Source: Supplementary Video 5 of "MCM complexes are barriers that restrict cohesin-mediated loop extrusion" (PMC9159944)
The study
The authors ask whether MCM, the replicative helicase complex loaded on DNA before replication, affects cohesin, which moves along DNA and extrudes it into loops. They use Hi-C in mouse zygotes and human cells, simulations and single-molecule imaging with purified proteins.

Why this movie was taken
It belongs to the single-molecule part, in vitro, with no cells. A linear DNA of about 21 kb, carrying the yeast origin ARS1 about 5.3 kb along it, is tethered by both ends to a slide. Yeast MCM (unmodified Mcm3) was loaded with ORC, Cdc6 and Cdt1, then human cohesin (STAG1) was added; a high-salt wash removed free protein and loading factors. Imaging is by TIRF in 0.5 M NaCl, without buffer flow. Four panels, left to right: DNA (blue, SYTOX Orange, stained after imaging), MCM (magenta, LD655 on Mcm6), cohesin (green, Janelia Fluor dye on SCC1), merge. The printed clock runs from 0 to 215.28 s; acquisition about 6 frames per second. No scale bar.

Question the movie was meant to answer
How does cohesin move along DNA that carries MCM at high salt, and what happens when the two meet?

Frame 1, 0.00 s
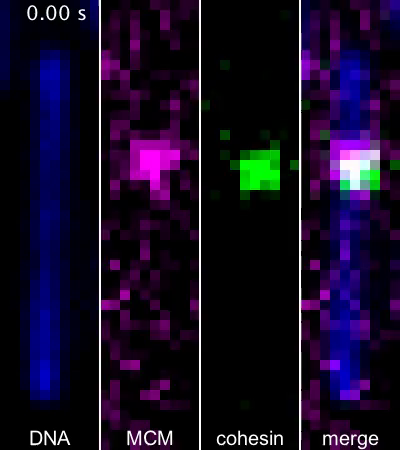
This is a minimal chromatin system: one DNA held at both ends, carrying the two ring-shaped complexes that a G1 chromosome would carry. ORC, Cdc6 and Cdt1 load MCM as a double hexamer encircling duplex DNA. It stays inactive until firing factors, absent here, convert it into helicases. Cohesin is a much larger SMC ring that can extrude loops using ATP and NIPBL, or entrap DNA topologically and slide along it. With free protein and loaders washed away and 0.5 M salt weakening electrostatic contacts, cohesin that remains is probably entrapped, and any movement should be thermal diffusion rather than extrusion. The tethered ends keep a ring from slipping off, so the test is whether cohesin passes MCM, pushes it or is stopped by it.

At the start, one MCM focus sits roughly a third of the way along the DNA, close to where ARS1 is expected if this is the origin-proximal end, so it is plausibly origin-loaded. A single cohesin focus largely overlaps it, centred slightly toward the longer arm, which is otherwise free of cohesin. The two are within the diffraction limit, hundreds of base pairs or more, so this shows proximity, not contact. One frame cannot tell whether cohesin is held there or just passing.

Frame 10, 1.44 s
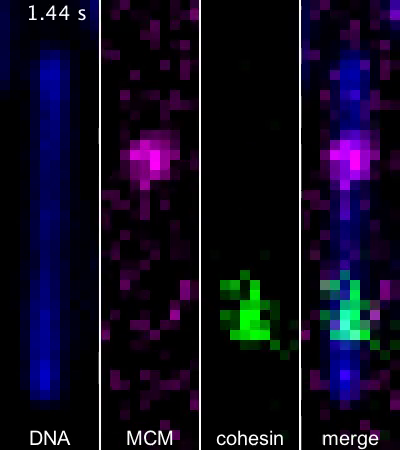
Cohesin is sliding freely along the long arm of the DNA while MCM stays put, which settles the open question: cohesin was not stably held at MCM at the start. By 0.36 s it lies roughly 6 kb from MCM, taking the tethered DNA as about 21 kb. It is back overlapping MCM's long-arm edge at 0.72 s, then about 4 kb away at 1.08 s and 9 kb at 1.44 s. Moves of several kilobases in a third of a second, with a reversal, fit thermal diffusion of a ring around DNA. Loop extrusion measured elsewhere runs at about 1 kb/s, far too slow. Cohesin's elongated focus probably reflects sliding within one exposure.

MCM does not shift after the return, so cohesin has not visibly pushed it. Cohesin is then seen on the same side again, as expected if MCM blocks it, but one return could also be a chance turn. Repeated encounters are needed.

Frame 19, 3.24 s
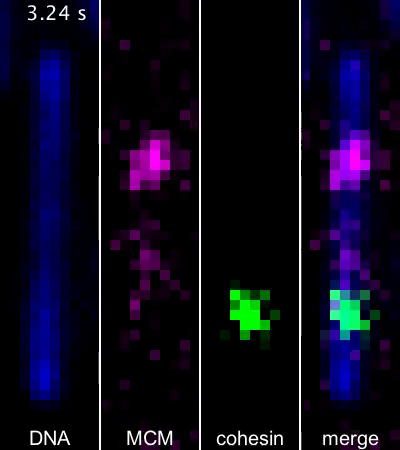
Cohesin makes a second round trip along the long arm and again fails to get past MCM. From about 10 kb away at 1.80 s it slides to roughly 5.5 kb, then overlaps MCM's long-arm side at 2.52 s. It is about 6 kb away again at 2.88 s and 9 kb by 3.24 s. Its signal is faint and spread out in mid-journey but compact at 1.80 s, as expected if it travels during an exposure. The visit leaves MCM in place and cohesin free within about 0.4 s, so their encounter does not form a lasting bond. At this salt, MCM probably acts as a steric obstacle.

Cohesin also turned back at 1.80 s with several kilobases of bare DNA ahead, so a diffusing ring can reverse without meeting anything. Two returns therefore favour a barrier without proving one. Stronger evidence would be cohesin's continued absence from the short arm over many visits.

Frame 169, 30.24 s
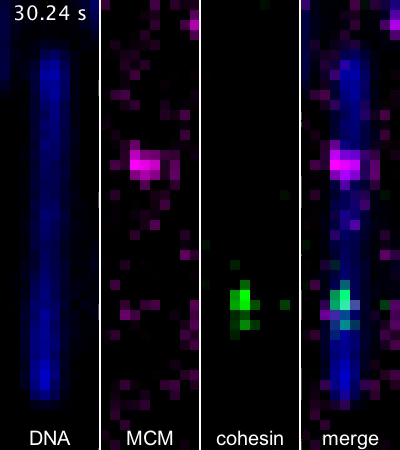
Cohesin keeps diffusing back and forth along the long arm, and MCM increasingly looks like a barrier. In these 27 s cohesin comes up to MCM about eight separate times, for example at 4.32, 14.04, 18.36 and 28.08 s, centred within 1 kb of it, and each time it reappears on the long arm. Between visits it ranges out to 11 or 12 kb, as at 3.60, 10.80 and 21.60 s. It usually leaves within a second, so contact does not hold it.

At these speeds cohesin could explore the whole molecule within a few seconds, so positions 4 to 5 s apart are nearly independent. The short arm is roughly a third of the DNA; if MCM could be passed freely, six such samples in a row on the long arm would occur only about one time in ten. In fact no frame, at nearly three per second, shows cohesin on the short arm. A crossing and return between two frames remains possible, but could hardly recur unseen.

Cohesin's signal falls to about half near 6.5 s while its motion continues as before, probably a change in dye state or number. MCM holds its site within localisation noise, as expected of a salt-stable ring encircling DNA, so cohesin neither displaces nor drags it. Cohesin's persistence after 30 s in 0.5 M salt supports topological entrapment.

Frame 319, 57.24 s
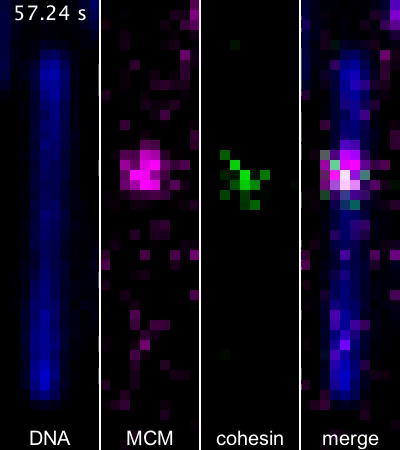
Cohesin keeps meeting MCM and coming away on the long arm, about nine separate times in these 27 s, which strengthens the barrier reading. It overlaps MCM at 32.76 s and again at 33.84 s, with nearly 5 kb of separation between. After another visit at 36.36 s it slides to almost 13 kb away, close to the far tether, by 37.80 s, and is back beside MCM by 39.24 to 39.60 s. These are separate visits rather than one long stay, so any association is reversible within about a second. At 52.56 s its signal spans roughly 3 to 7 kb from MCM, probably fast sliding within one exposure.

By 57.24 s cohesin overlaps MCM once more, centred slightly toward the long arm. The two are too close to tell contact from the start of a bypass; the side on which cohesin reappears will help.

Leaving out this ambiguous position, eleven spaced samples have found cohesin on the long arm, expected about once in a hundred if it passed freely, and no frame between them shows it on the short arm. MCM stays at its site throughout, neither pushed nor dragged.

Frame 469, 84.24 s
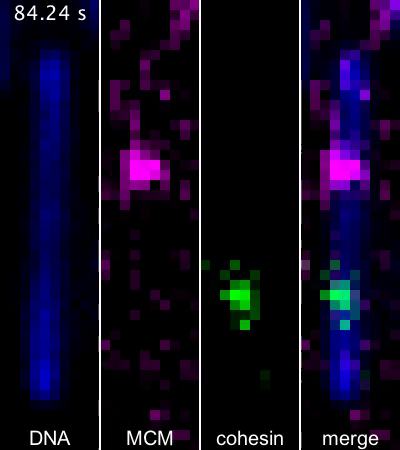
The ambiguous encounter ended without a bypass: cohesin that overlapped MCM at 57.24 s stays within 3 kb until about 58.3 s, then slides along the long arm to roughly 10 kb at 61.92 s and nearly 13 kb at 62.28 s. It then meets MCM about eight more times and always returns to the long arm. The overlaps at 66.24 and 70.56 s are separate visits: cohesin is 10 kb away at 66.60 s, beside MCM at 67.32 s, 8 kb away at 67.68 s, beside MCM from 69.12 to 69.84 s and 8 kb away again at 70.20 s. It lies roughly 3 kb away at 75.24 s and 8 kb away at 79.92 and 84.24 s.

Cohesin spends roughly a quarter of this stretch within about 2 kb of MCM, against some 15% expected for even wandering over the long arm, so slight retention is possible. Its stays last only about a second, consistent with steric blocking plus at most weak, salt-sensitive attraction.

Fifteen clearly resolved, spaced samples now place cohesin on the long arm, about two in a thousand by chance if MCM were freely passable. MCM again stays at its site, so cohesin's repeated approaches do not displace it.

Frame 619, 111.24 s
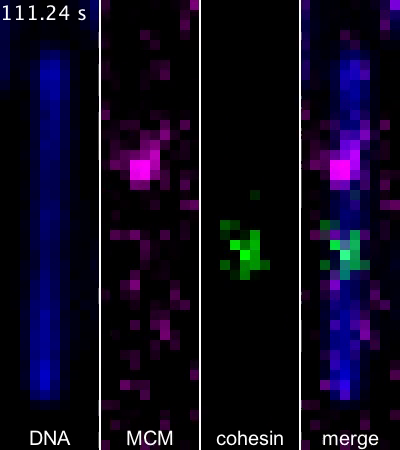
Cohesin explores nearly the whole long arm and meets MCM about five times, each time coming back on the same side. The clearest visits are at 86.04, 96.12, 106.20 to 106.56 and 110.88 s. It lies about 12 to 13 kb from MCM at 88.56 s, close to the far tether, about 11 kb away at 93.24 s and 7 kb at 97.92 and 102.24 s. After overlapping MCM at 106.56 s it is 11 kb away one frame later, so it is not held; it is about 5 kb away at 111.24 s. Cohesin stays threaded on the DNA even near its end, as expected if the tether retains a ring. Its signal is typically brighter toward that end, probably because DNA near an anchor fluctuates less.

Cohesin spends only about an eighth of this interval within 2 kb of MCM, close to what even wandering would give, which weakens the suggestion of retention.

Twenty resolved, spaced samples now lie on the long arm, about three in ten thousand by chance if passage were free, and no frame shows cohesin on the short arm. MCM keeps its site, so steric blocking remains the simplest explanation.

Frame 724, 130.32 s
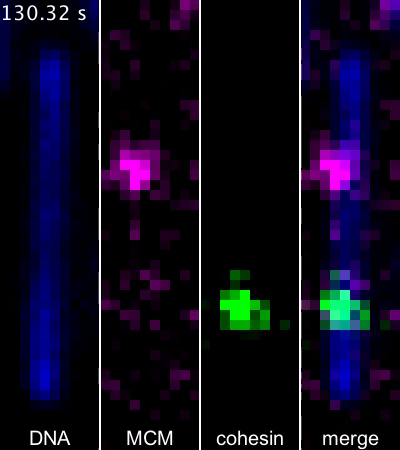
Cohesin keeps diffusing along the long arm and meets MCM at least four more times, at 111.60, 123.12, 125.28 and 127.44 to 128.52 s, touching again at 129.24 s before moving off. Each time it comes back on the long arm, and between visits it reaches 10 to 12 kb. The stay around 128 s, four frames within 2 kb of MCM, is one of the longest so far, yet lasts only about a second. At 117.36 s its signal is faint and scattered over several kilobases, so the ring was probably sliding during the exposure.

From about 119 s cohesin is roughly one and a half times brighter wherever it sits on the DNA, while its motion is unchanged. A change in dye state is the likeliest cause, since free cohesin was washed away. Its brightness beside MCM from 123 to 129 s therefore does not show tighter binding. Even so, it remains brightest toward the far tether, consistent with a steadier DNA end.

The count is now 26 long-arm samples, about three in 100,000 by chance if passage were free. MCM stays at its site through all these encounters, so the blocking interpretation is reinforced.

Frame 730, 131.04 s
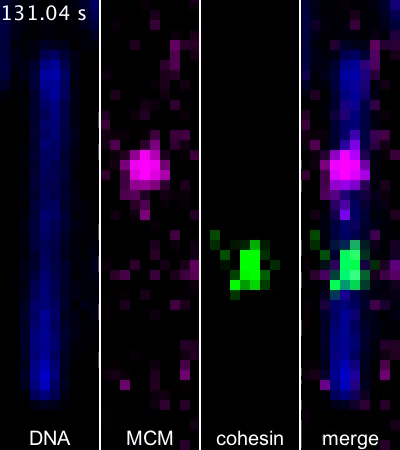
Cohesin drifts back toward MCM along the long arm but does not reach it, so this interval does not test the barrier. Cohesin lies about 8.5 kb from MCM at 130.32 s, 7 kb at 130.68 s and 6 kb at 131.04 s. These steps of a little over 1 kb are smaller than the multi-kilobase moves of the first seconds, but a random walk mixes short and long steps. Two in the same direction happen by chance half the time, so they need no motor. Cohesin's compact signal fits its having moved little within each exposure.

MCM keeps its position along the DNA while cohesin is kilobases away, with no change in brightness beyond frame-to-frame noise. It and cohesin both shift slightly sideways, probably from transverse DNA motion or localisation noise rather than sliding.

Samples this close together are not independent, so the tally stays at 26. The next informative moment is whether cohesin continues to MCM or turns back in open DNA.

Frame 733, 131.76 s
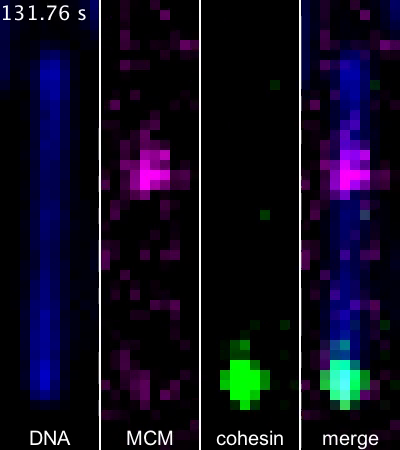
Cohesin turns back in open DNA and then slides almost to the far tether, so this approach does not test the barrier either. Cohesin edges in from about 6 kb to 4.5 kb from MCM at 131.40 s, then lies about 12.5 kb away by 131.76 s. A visit to MCM between those two frames would have needed some 17 kb of travel in 0.36 s, which is unlikely.

The 8 kb jump averages over 20 kb/s, far beyond loop extrusion, and follows steps of only 1 to 1.5 kb. Such mixed steps suit a freely diffusing ring, though slower stretches could also reflect transient DNA contacts.

Near the tether cohesin is bright and compact, with a faint trail back along the DNA that probably records its arrival. It remains on the DNA there, as expected if the anchor retains a topologically entrapped ring. MCM stays at its site, its brightness varying only within frame-to-frame noise. The tally stays at 26.

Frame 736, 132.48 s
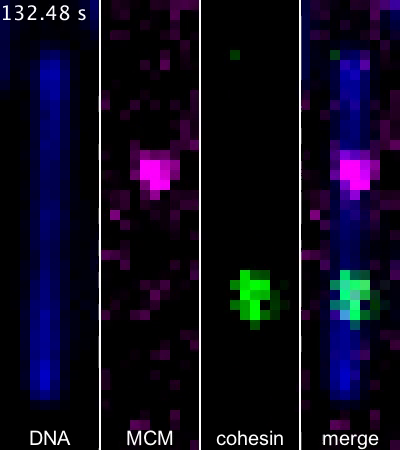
Cohesin slides away from the far tether and back along the open long arm, so it was neither stuck to the anchor nor lost from the DNA. From about 12.5 kb from MCM it moves to roughly 9 kb at 132.12 s and 7.5 kb at 132.48 s. Its signal becomes dimmer and more ragged, probably from sliding or DNA fluctuation during the exposure.

The six steps since 130.32 s have a root-mean-square size near 4 kb per 0.36 s, or very roughly 20 kb²/s of one-dimensional diffusion. One long jump dominates that estimate, but it predicts that cohesin would forget its position along the whole DNA in about 2 s if MCM were passable. This supports treating the samples several seconds apart as nearly independent, though the quoted odds remain approximate.

MCM stays at its site at its usual brightness. Cohesin did not reach it, so the barrier is untested here and the tally stays at 26.

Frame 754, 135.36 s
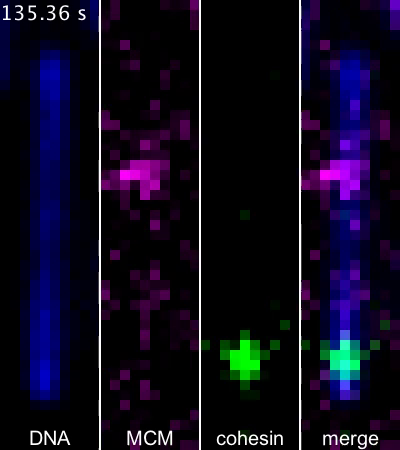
Cohesin makes another round trip along the long arm, this time reaching MCM's edge and leaving on the same side. It slides out to about 11.5 kb from MCM at 132.84 s, then through 10 kb to roughly 3 kb at 133.92 s. By 134.64 s it partly overlaps MCM's long-arm side, centred 1.5 to 2 kb away, but lies about 8.5 kb away at 135.00 s and 11 kb at 135.36 s. The outward jump, near 20 kb/s, again fits thermal diffusion and rules out any lasting bond.

Cohesin's signal is faint near MCM and bright once it leaves, so no dye was lost; motion blur or DNA moving away from the surface probably dims it. Contact itself is not resolved, and a brief crossing and return around the visit cannot be excluded.

MCM's signal flickers and skews sideways but keeps its place along the DNA, so cohesin neither pushes nor drags it detectably. Adding only 135.36 s as a spaced sample makes the tally 27, roughly two in 100,000 by chance if passage were free.

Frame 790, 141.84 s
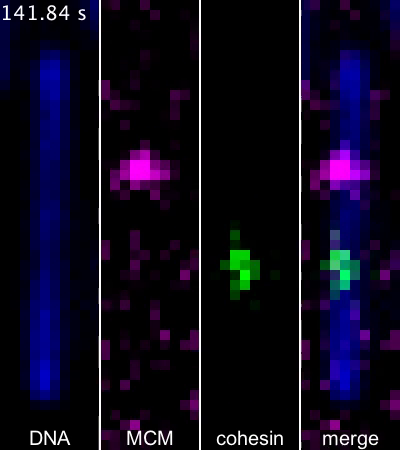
Cohesin makes another full tour of the long arm, meeting MCM twice and turning back on the same side. From about 10 kb away at 136.80 s it reaches MCM's long-arm edge by 137.52 s, its signal scattered as if still sliding, and is 6 kb away at 137.88 s. By 138.24 s it is back, and it stays within about 1.5 kb through 138.96 s, compact and overlapping MCM on the long-arm side. It is 7 kb off at 139.32 s and 12 kb at 139.68 s, so any contact lasted about a second. It remains near the far tether at 141.12 s, then returns to about 6 kb at 141.84 s.

In other single-molecule work, diffusing human cohesin often passed nucleosomes of about 11 nm but never particles of about 21 nm (PMC5167347). The MCM double hexamer is probably bulky enough to hinder it similarly, despite cohesin's large ring.

MCM keeps its site after both encounters. Counting only 141.84 s, the tally is 28, about one in 100,000 by chance.

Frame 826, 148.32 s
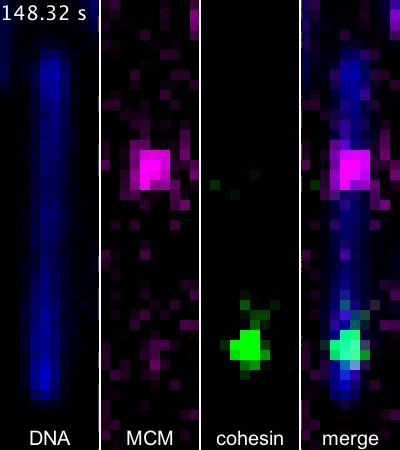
Cohesin makes two approaches to MCM and returns each time into the long arm, never seen beyond it. From about 6 kb away it dips to MCM's edge at 142.20 s and is 7 kb off one frame later, then wanders to 8 kb at 143.28 s, 7 kb at 144.00 s and almost 13 kb at 144.36 s. At 145.44 s its signal is a thin streak over roughly 1 to 4 kb from MCM, probably a ring sliding during the exposure. By 145.80 s it overlaps MCM, centred within 1 kb, and lies about 2 kb away at 146.16 s. By 146.52 s it has jumped to 8 kb, and it lies near 11 kb at 147.60 and 148.32 s. That departure, over 6 kb within 0.36 s, fits free diffusion and again argues against a lasting bond.

MCM keeps its site through the visits, so cohesin exerts no visible push.

The tally becomes 29, roughly eight in a million by chance. Those odds reject free passage at this site, but do not by themselves identify the obstacle: unlabelled protein or a DNA defect there could also block. ORC is unlikely after the salt wash. In the study's companion recording at the same salt without MCM, cohesin crosses the corresponding region freely, which favours MCM.

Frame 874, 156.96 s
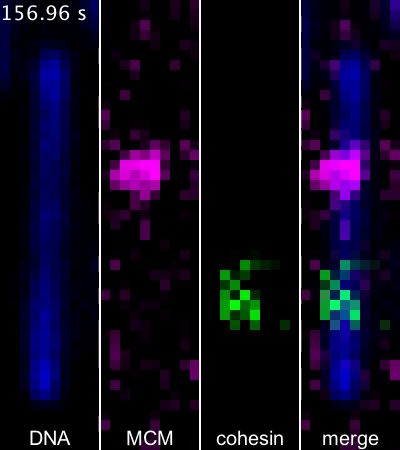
Cohesin keeps shuttling along the long arm and is turned back from MCM's side several times without being seen to cross. From about 10.5 kb away it slides to 3 kb at 149.76 s and, after reaching nearly 12 kb, to 3.5 kb at 152.64 s with a faint tail toward MCM. By 153.00 s it overlaps MCM's long-arm edge, centred about 1.4 kb away, and is 6 kb off one frame later. It comes within about 2 kb again at 154.44 s, and from 155.88 to 156.60 s it hovers 1.5 to 2.5 kb from MCM before reaching 7.5 kb at 156.96 s. Its ragged signal there, spread over about 4 kb, has near-average total brightness, so it reflects sliding or sideways DNA motion rather than bleaching.

MCM keeps its site and brightness. Adding two spaced samples makes the tally 31, roughly three to four in a million by chance.

This evidence concerns passive sliding only. Whether MCM would also stop ATP-driven loop extrusion, where cohesin need not encircle DNA, is not tested here.

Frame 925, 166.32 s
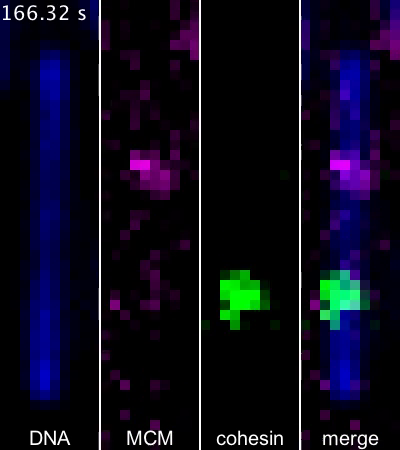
Cohesin makes another tour of the long arm, reaching MCM's edge and returning on the same side. From about 6.5 kb away at 158.76 s it slides to 12 kb, close to the far tether, then back through 11 kb to MCM's edge. From 163.08 to 164.16 s it hovers 1 to 2.5 kb from MCM, partly overlapping it, about as long as any visit so far. By 164.52 s it is 3.5 kb away and by 164.88 s near 12 kb; at 166.32 s it is about 7.5 kb away. A step of more than 8 kb in 0.36 s is uncommon but has been seen before in open DNA, so leaving MCM needs no motor or push.

MCM keeps its site and brightness through the visit, but its signal begins to fall from 165.60 s and is little more than half its usual level at 166.32 s, with cohesin kilobases away. This is probably flicker or dye loss; partial loss of MCM subunits cannot be excluded unless the signal recovers.

Two more spaced samples make the tally 33, roughly one to two in a million by chance.

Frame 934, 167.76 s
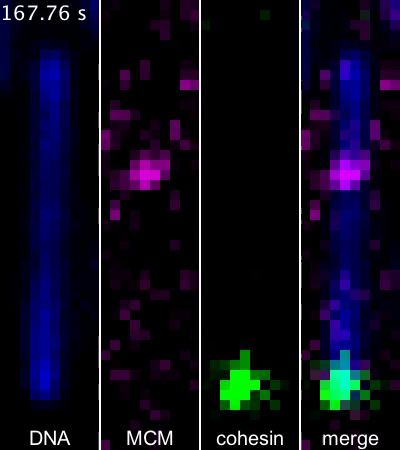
Cohesin wanders back and forth in the open long arm and ends near the far tether without being seen to reach MCM, so the barrier is not tested here. From about 7.5 kb away it moves to roughly 9.5 kb, back to 6 kb at 167.04 s, then out through 10.5 kb to 13 kb. Reversing twice on bare DNA is what thermal sliding predicts. These steps, about 3 kb root-mean-square per 0.36 s, give very roughly 15 kb²/s, close to my earlier 20, without relying on a single long jump.

Cohesin's signal is faint and stretched over several kilobases in mid-journey but compact at 166.32 s and at the tether, so the ring was probably sliding during the intermediate exposures. It again remains threaded at the DNA end.

MCM recovers almost to its usual brightness at 167.04 s but drops again at 167.40 s, so on average it is dimmer than before 165 s. The fluctuation suggests a dye switching between states rather than protein coming and going, though subunit loss cannot be excluded. MCM's site does not move. These closely spaced positions are not independent; the tally stays at 33.

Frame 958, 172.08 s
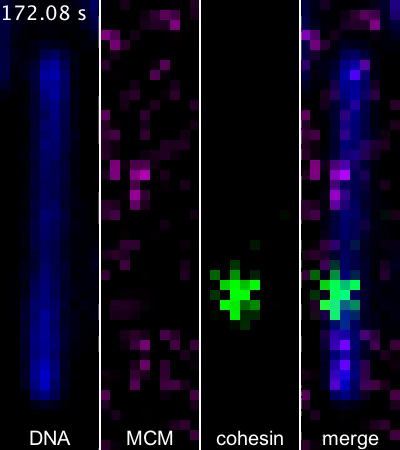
Cohesin makes another full tour of the long arm, coming up against MCM and leaving again on the same side, and MCM's signal then drops abruptly. Cohesin slides from near the far tether to about 7 kb from MCM by 169.20 s and overlaps MCM's long-arm edge at 170.28 and 170.64 s, centred about 1.5 kb away. It is roughly 6 kb off at 171.00 s and 11 kb at 171.36 s, then 7 kb at 172.08 s. Two successive steps of 4 to 6 kb per 0.36 s are within the range of diffusion, so leaving needs no motor, and any contact with MCM broke quickly. Cohesin is bright and compact beside MCM this time, so its dimness at 134.64 s was not set by that location alone.

MCM holds its site through the visit, but between 171.00 and 171.36 s its signal falls to less than half and is still low at 172.08 s. Cohesin was already kilobases away, so the fall does not coincide with a collision. So abrupt a drop suits one of two labelled Mcm6 subunits bleaching, as a double hexamer would allow; loss of one hexamer is the alternative. The tally becomes 34, about one in a million by chance.

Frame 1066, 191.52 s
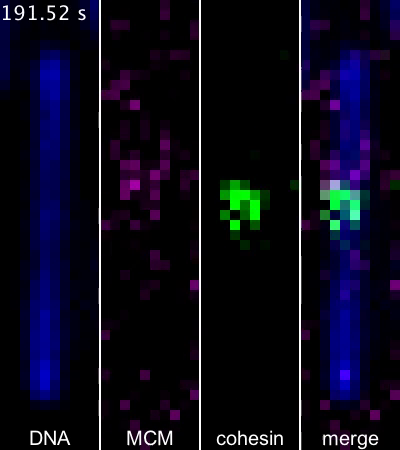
Cohesin goes on visiting MCM and turning back although MCM's signal stays below half its original level, and it ends against MCM's long-arm edge with that encounter still open. It is 11 to 12 kb away at 173.52 s, beside MCM for about a second from 176.40 s, and back there at 182.88 to 183.96 s, 185.40 s and 190.08 s. In between it reaches 12 to 13 kb near 181 and 187 s. At 182.16 s its signal is faint and spread over about 5 kb, probably a sliding ring. By 191.52 s it is centred about 2 kb from MCM and partly overlaps it.

MCM's signal does not recover: after the drop near 171 s it holds a steady lower level for 20 s, faint and patchy but at the same site. It was therefore not flicker but a lasting step, as when one of two dyes bleaches. The undiminished barrier supports bleaching, although one remaining hexamer might also suffice.

In CTCF, a short YxF motif in the N terminus binds cohesin's STAG–SCC1 surface (PMC10279526) and helps hold it. Cohesin's quick departures show no comparable retention by this unmodified yeast MCM at 0.5 M salt, so bulk alone probably accounts for the blocking. Five more resolved samples make the tally 39, around one in ten million by chance.

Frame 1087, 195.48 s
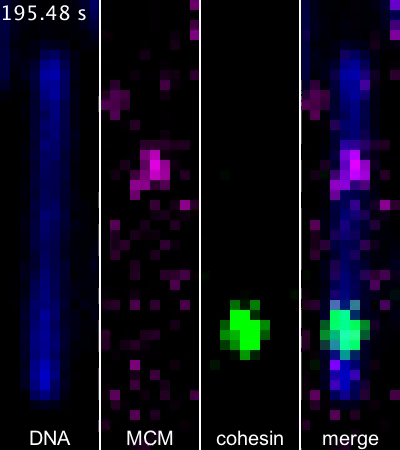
The encounter left open at 191.52 s ends without a bypass: cohesin moves in to overlap MCM at 191.88 s, then leaves on the side it came from and goes back to wandering the long arm. It is roughly 5.5 kb away by 192.24 s and 8 kb by 192.96 s, returns to about 2.5 kb at 193.68 s with its signal reaching close to MCM's edge, then moves through 7 kb to nearly 10 kb. The swings of 4 to 5 kb per 0.72 s are what the earlier diffusion estimate predicts. At 194.40 s cohesin is spread over about 5 kb, probably sliding within the exposure.

MCM remains at its site after the visit, so cohesin neither evicted nor visibly pushed it. Its signal varies from frame to frame and looks brighter at 195.48 s, but stays around the reduced level reached near 171 s, with no return to the original brightness.

Cohesin has tested MCM only from the long-arm side. A double hexamer, two hexamers head to head, should present a similar face from the short arm, but this molecule cannot show that. The tally becomes 40, just under one in ten million by chance.

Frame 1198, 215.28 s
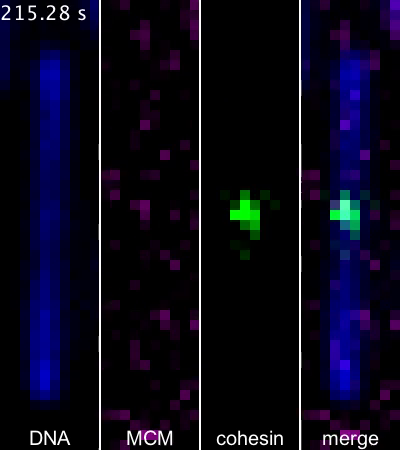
Cohesin tours the long arm again and returns to MCM's edge at 203.40, 208.08 and 212.04 s, each time leaving on the same side, before MCM's signal disappears. From nearly 10 kb away it reaches the far tether near 200 s, comes in to about 3.5 kb at 202.32 s and to MCM at 203.40 s, then moves out to 8 and 12 kb. After the overlap at 212.04 s it is 8 kb away by 212.76 s, 12 kb at 214.56 s and about 2.5 kb from the site at 215.28 s.

MCM keeps its reduced level to about 211.7 s, with single noisy frames such as 198.72 s nearly blank. From 212.04 s only a weak haze is left, and from 213.84 s nothing above background. Two successive losses, near 171 and 212 to 214 s, suit two labelled Mcm6 subunits bleaching in turn, as in one double hexamer. The last loss begins as cohesin visits, so dissociation cannot be excluded, and I leave out the last sample. Less than two seconds remain, too little to show whether the barrier persists. The tally becomes 44, nominally two in a hundred million by chance.

Overall, cohesin diffuses rapidly and remains threaded on DNA, but is repeatedly confined to one side of MCM without lasting capture. Steric blocking by MCM is the simplest explanation, from one molecule and passive sliding only.

